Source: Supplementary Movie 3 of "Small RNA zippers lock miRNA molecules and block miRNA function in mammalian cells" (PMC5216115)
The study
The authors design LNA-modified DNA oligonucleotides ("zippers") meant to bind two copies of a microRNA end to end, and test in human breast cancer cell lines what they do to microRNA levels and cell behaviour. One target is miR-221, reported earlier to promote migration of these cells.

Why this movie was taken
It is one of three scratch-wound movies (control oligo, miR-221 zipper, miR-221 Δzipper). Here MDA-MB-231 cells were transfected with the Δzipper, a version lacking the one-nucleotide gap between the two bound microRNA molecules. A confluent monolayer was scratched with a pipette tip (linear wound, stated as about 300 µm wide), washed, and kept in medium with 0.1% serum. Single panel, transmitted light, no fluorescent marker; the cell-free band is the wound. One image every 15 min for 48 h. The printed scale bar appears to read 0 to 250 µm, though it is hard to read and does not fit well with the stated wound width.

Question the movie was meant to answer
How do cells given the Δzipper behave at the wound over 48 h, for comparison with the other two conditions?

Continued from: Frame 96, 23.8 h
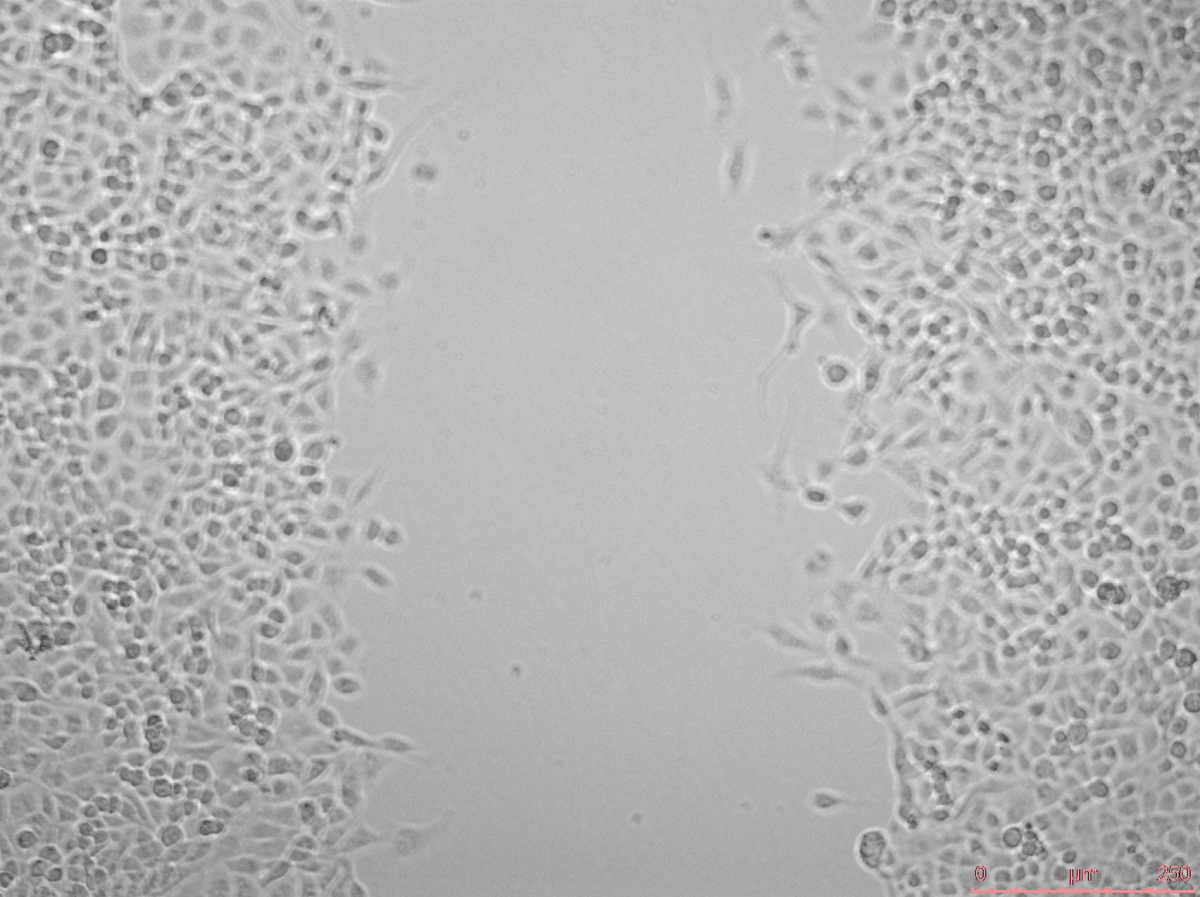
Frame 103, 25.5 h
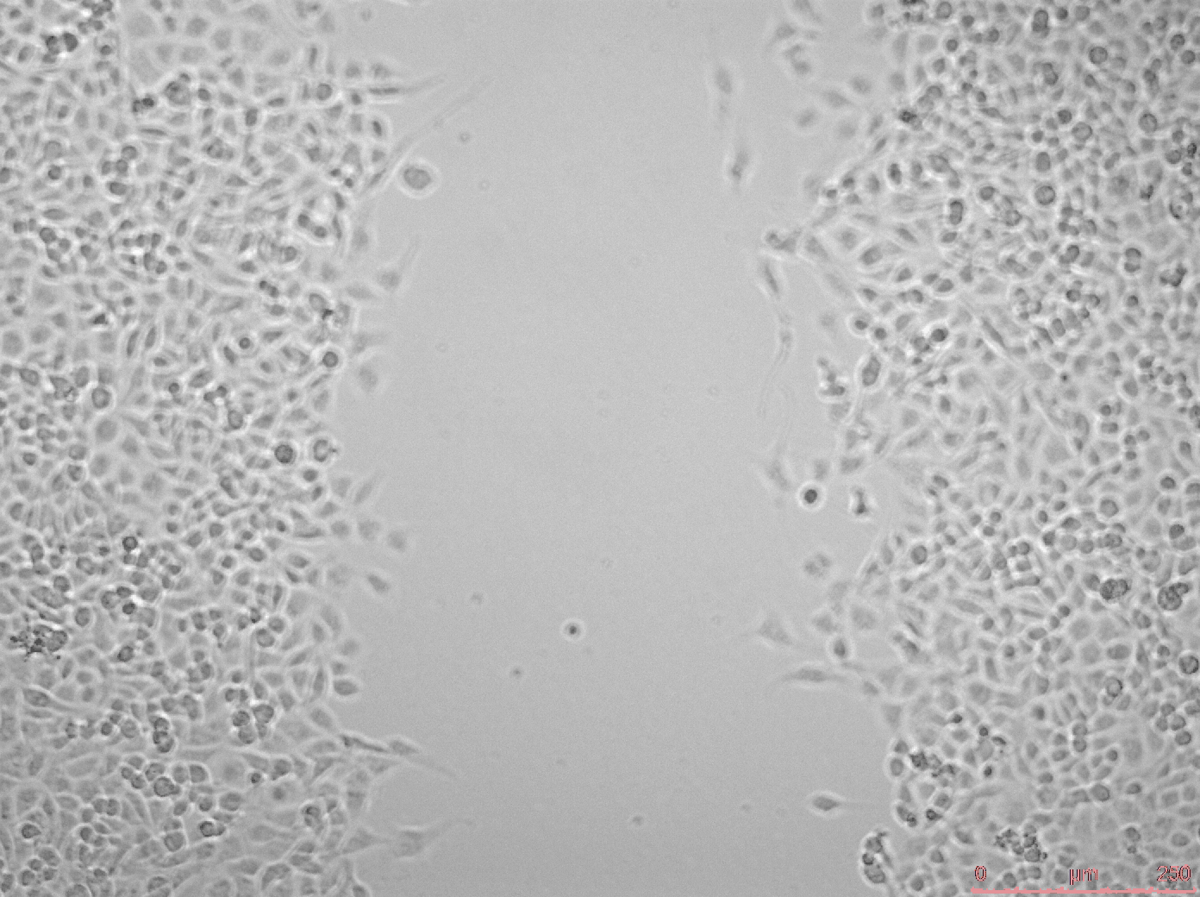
One border cell is probably dying while another that blebs has most likely divided, and neither sheet makes a clear net advance. On the more active border, the swollen, vesicular cell broke into bubbly pieces by 24.0 h and is still a cluster of vesicular lobes, supporting my earlier suspicion; apoptosis is likely. A large, round cell farther along, just ahead of this margin, looks similar at 25.5 h but has a different history: it split cleanly into two joined bodies at 24.5 h and only then became lobed and bubbly. Cytokinesis with vigorous cortical blebbing fits that order better than fragmentation. Low serum or transfection stress could contribute to death, but the movie cannot tell which.

The two cells left ahead by the disbanded tongue have both drawn in: each was compact by 24.5 h, one round and smooth, the other later two-lobed. On the slower margin, the recently divided pair has separated and flattened, and some border cells extend thin processes. A cell ahead of it put out a long process, then rounded by 25.5 h; mitosis or detachment is possible. A small round body crossed several cell diameters per 15 min into the gap, too fast for crawling, so it is probably a detached cell drifting, not migration.

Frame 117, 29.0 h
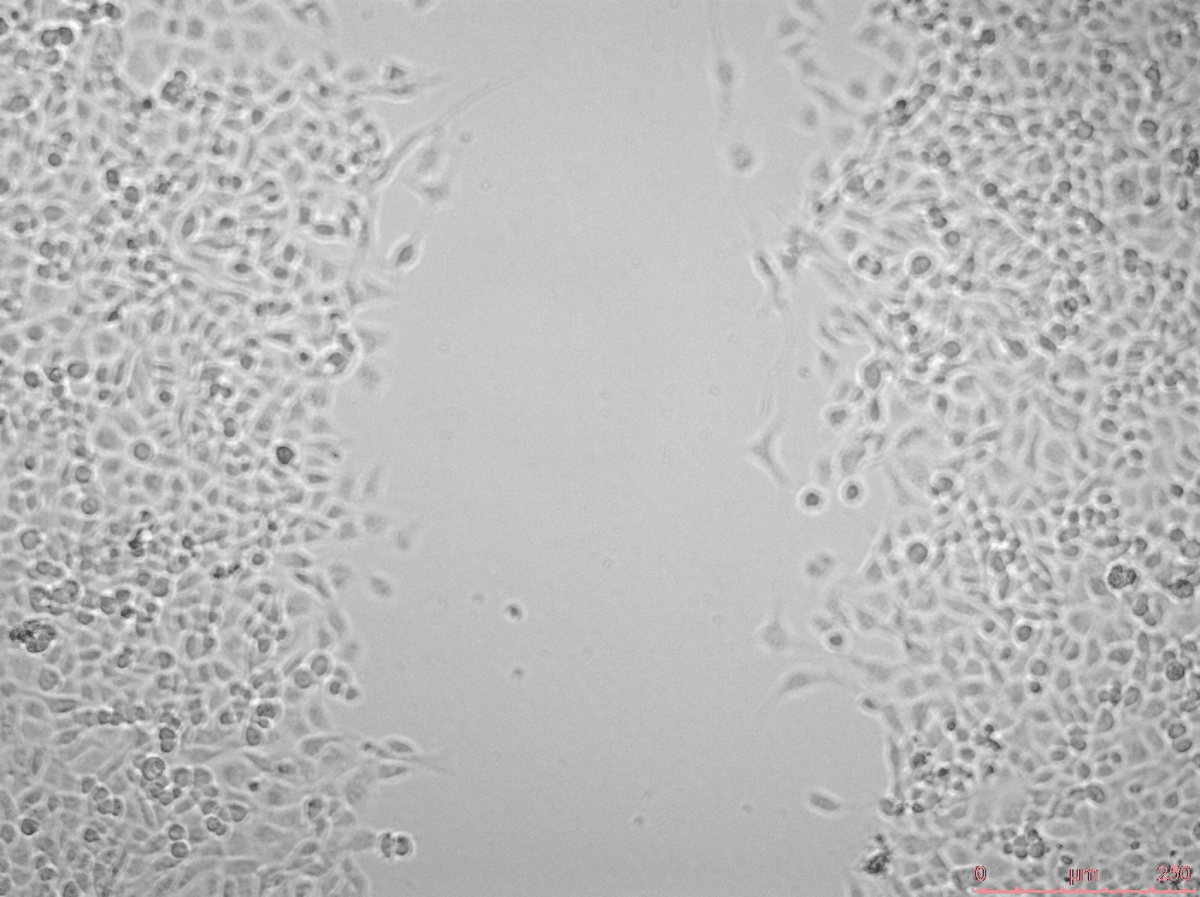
Division is still cycling the front cells out of migration, while the sheets creep forward by only about 10 µm of gap in 3.5 h. Mitosis now explains the rounded cell ahead of the slower margin: it formed a pair by 26.5 h and the daughters then spread into angular cells. Along the same margin, a stretched border cell held a long process until about 27.8 h, was round by 28.5 h and was a joined pair by 29.0 h, so a polarised leader can quickly give up its protrusion to divide. Behind the active margin, two cells rounded by 27.8 h and one has paired.

The blebbing pair near this border calmed: by 25.8 h one body was compact and another lay flat beside it with a process, as expected when daughters of a blebby division re-spread at different speeds. Death remains likely farther along, where the vesicular border cluster shrank to a dark, irregular remnant.

The two cells left by the tongue are now isolated, smooth and round, one since about 24.5 h and the other since about 28 h. A spread cell in the gap has newly rounded, while others extend thin processes with little translocation.

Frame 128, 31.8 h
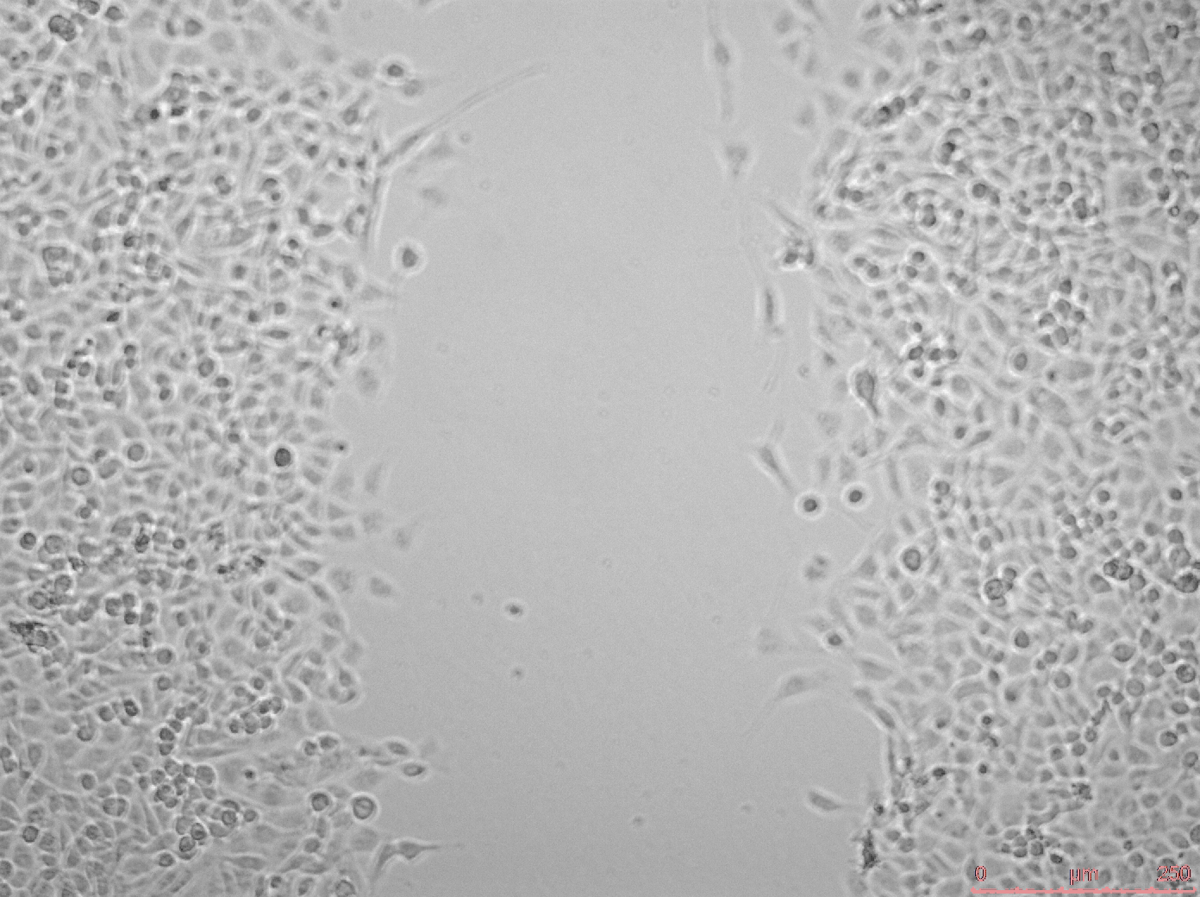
Individual cells keep protruding, retracting and dividing, while the gap narrows by only about 10 µm, a fraction of a cell. On the slower margin, the pair seen at 29.0 h has separated, and an angular cell there, probably a daughter, now sends a process into the wound. Nearby a large cell has rounded. Farther along, the tapered cell ahead of the sheet has withdrawn its process and stayed round since about 30 h; mitosis is likely, but no daughters have appeared. The border cell that put out a long, thin process at about 23 h now holds an even longer one, yet neither its body nor the sheet follows, so extension still lacks effective traction or rear release.

On the more active side, a large round cell inside the sheet became a pair by 30.0 h. A border cell rounded by 30.8 h, was two-lobed at 31.5 h and is lumpy at 31.8 h, so it is probably dividing with blebs, although death is possible. The two isolated round cells at this border have neither paired nor spread, after about 7 h for one and 4 h for the other, far longer than most mitoses here, suggesting mitotic delay, poor adhesion or death. The newly rounded gap cell re-spread while still single, so that was probably transient retraction, not division.

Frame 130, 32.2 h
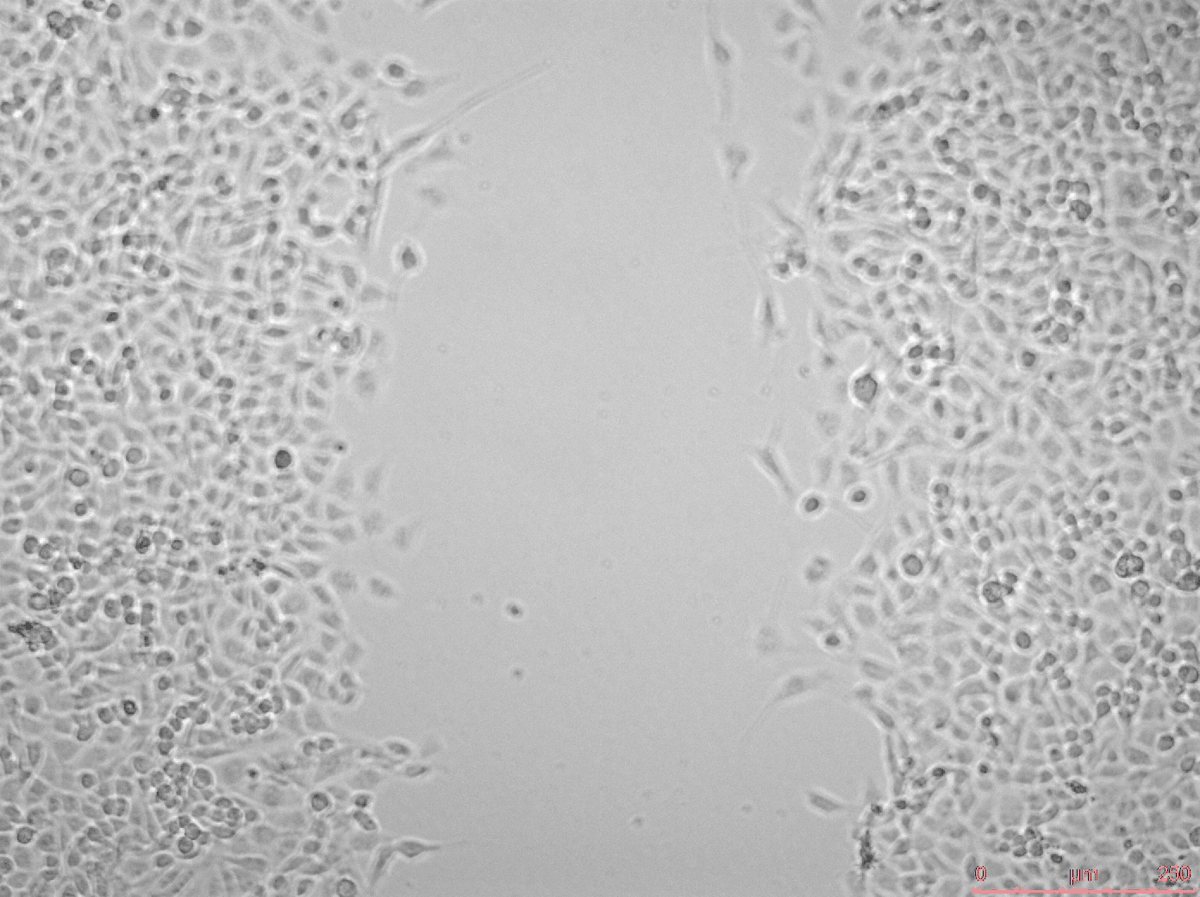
Mitosis is again pausing cells at the front, and neither sheet makes a net advance in this half hour. On the slower margin, the large cell that had just rounded split into two smaller joined cells by 32.0 h, so it was dividing. The partition took no more than one 15 min interval, consistent with rapid actomyosin-driven cytokinesis.

On the active margin, a large border cell with a tapered tail drew it in and was compact by 32.0 h. Mitotic entry is likely, though no daughters have appeared and transient retraction is possible. The lumpy border cluster has opened into several smooth lobes; as it has not flattened, blebbing, fragmentation and abnormal division all remain possible.

The long-rounded cell ahead of the slower margin is becoming slightly angular while still single, which weakens my mitosis reading and hints at re-spreading. Farther along, a border cell sends a short new process into the wound. The two isolated round cells remain unpaired and unspread.

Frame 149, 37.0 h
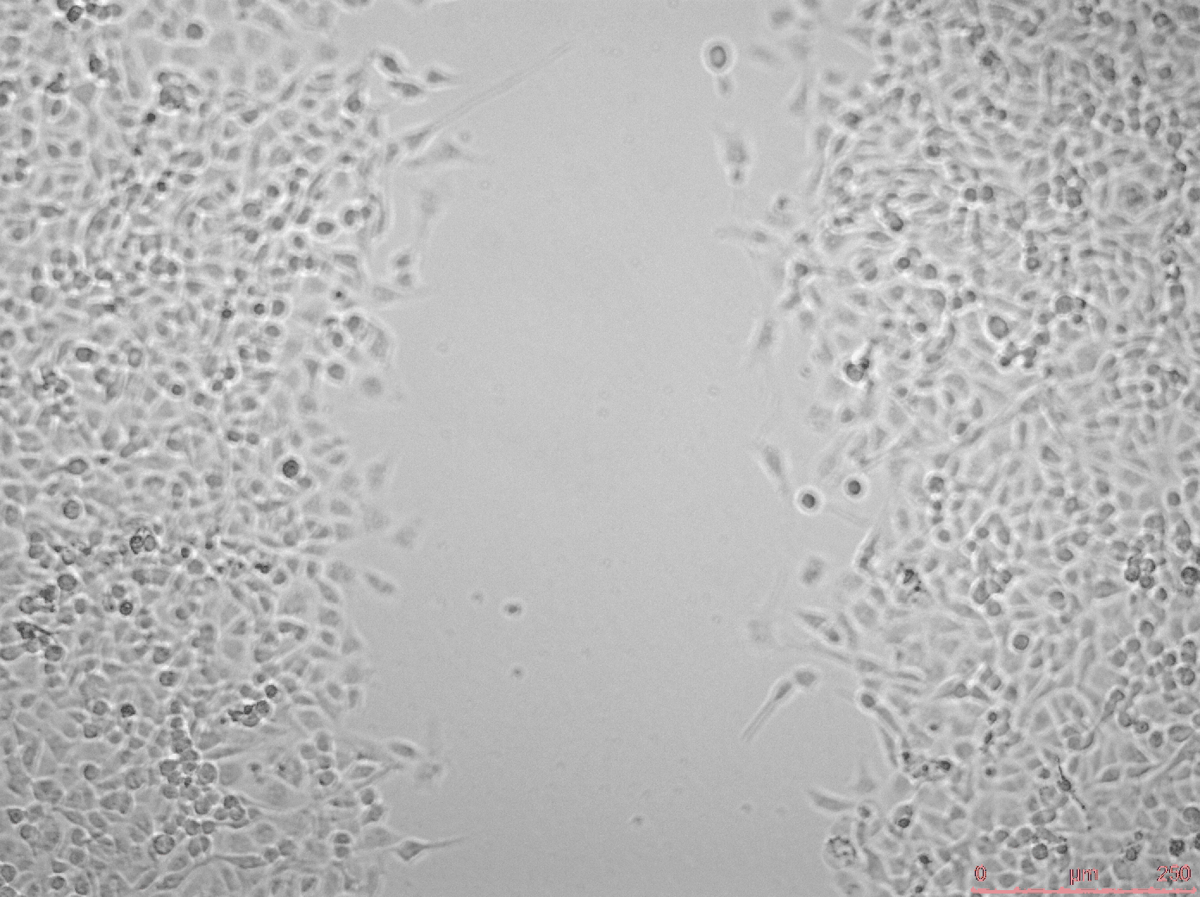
Both death and division are now turning over the border cells, while the two sheets creep together by about 20 µm in nearly 5 h, less than one cell length. On the active margin, the large cell that had drawn in its tail stayed round until 35.5 h, abruptly broke into lobes and bubbly pieces at 35.8 h and is now a smaller, dark, ragged body. That suggests apoptosis, possibly after a failed mitosis, rather than the division I expected.

The lumpy cluster nearby did the reverse: it opened into elongated cells with processes by 34.5 h, arguing against fragmentation and for blebby division or slow re-spreading. On the slower margin, the long-rounded cell rounded fully again and was a pair by 34.5 h, so my doubt about mitosis was probably wrong. Another border cell farther along rounded by 35.5 h and gave two elongated cells within about an hour.

A gap cell has been round since 35.5 h, and another cell ahead of the active sheet rounded near 35.5 h then re-extended long processes. The two isolated round cells remain unspread after about 12 and 9 h, making ordinary mitosis unlikely.

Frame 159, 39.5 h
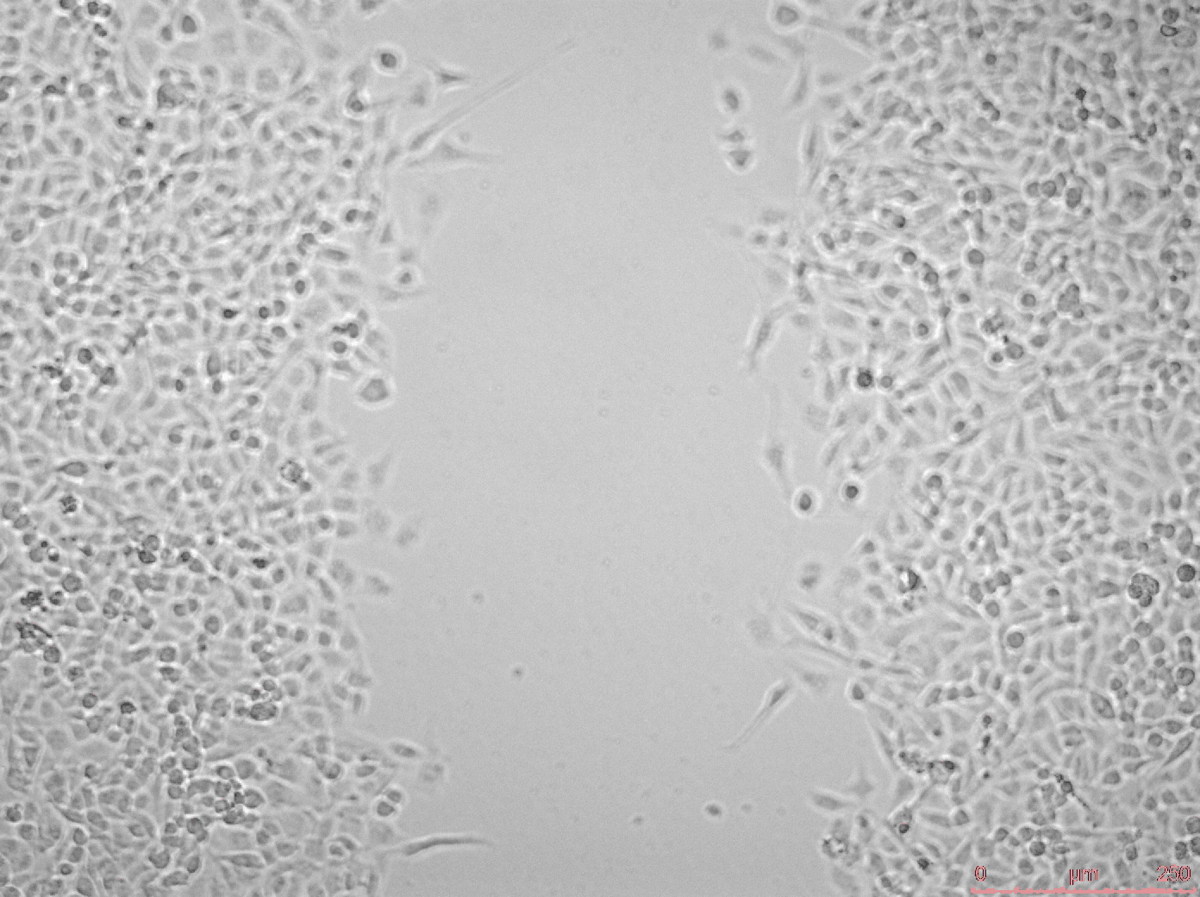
Mitosis and fragmentation continue to remodel the border, and the few cells that move do so singly, so the gap narrows by only about 10 µm in 2.5 h. Ahead of the active margin, the gap cell already round at 37.0 h split into a joined pair by 37.2 h, and its daughters lengthened and separated within about an hour. Its neighbour rounded as that pair formed, stayed round until 39.0 h and was itself a joined pair by 39.2 h. Even cells with no neighbours to crowd them therefore keep cycling.

The dark, ragged cell at the active border became smooth and round by 38.2 h, so my death reading was premature. A smaller body now sits beside it, fitting an unequal division or a large bleb. Deeper in that sheet, a large round cell has broken into a bubbly cluster. A dark round cell on the slower side turned bubbly by 37.5 h and has not re-spread, so death is likely there.

A wound-edge cell has drawn its body toward its long process, showing that traction and rear release can work. The two isolated round cells remain unspread.

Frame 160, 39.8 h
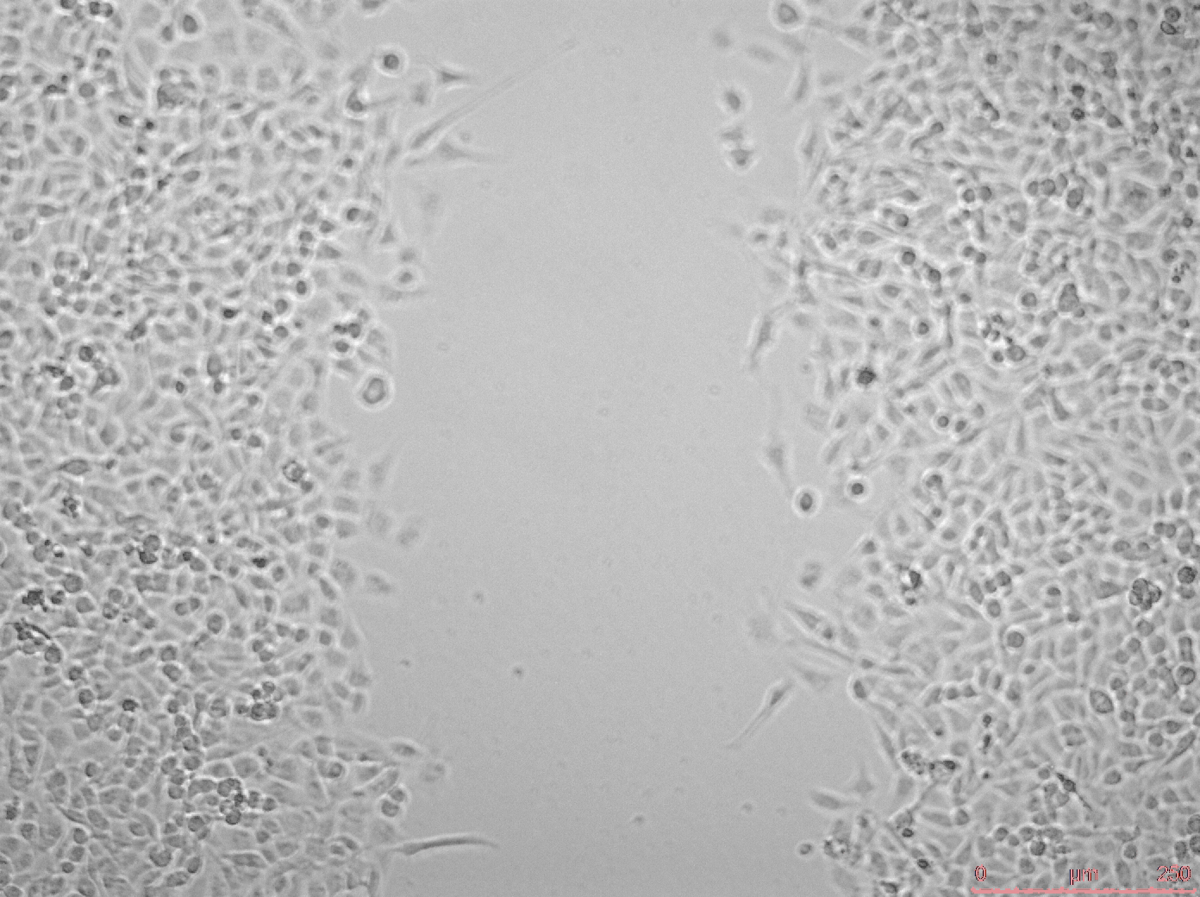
Division again turns over cells within the more active sheet, and neither margin advances in this single interval. One large round cell several rows behind the border became two joined, smaller cells, so cytokinesis was again quick. Nearby, the bubbly cluster has opened into several small, separate lobes. Since that cell had been large, smooth and round for more than an hour before it blebbed, a blebby cytokinesis is as likely as apoptotic fragmentation; only re-spreading or continued shrinkage could separate the two.

The dark border cell that had smoothed is ragged and spiky again, and the smaller body beside it has gone. That argues against my unequal-division reading: the companion was probably a loose cell or shed bleb. A similar round body has appeared a few cell diameters deeper in the sheet, beside another round cell, so it may have drifted there, although a division of that neighbour is also possible. Repeated loss and return of a smooth outline suggests unstable cortical actomyosin, from stress or early death.

The newly divided gap pair has not yet flattened, and the two isolated round cells remain unspread.

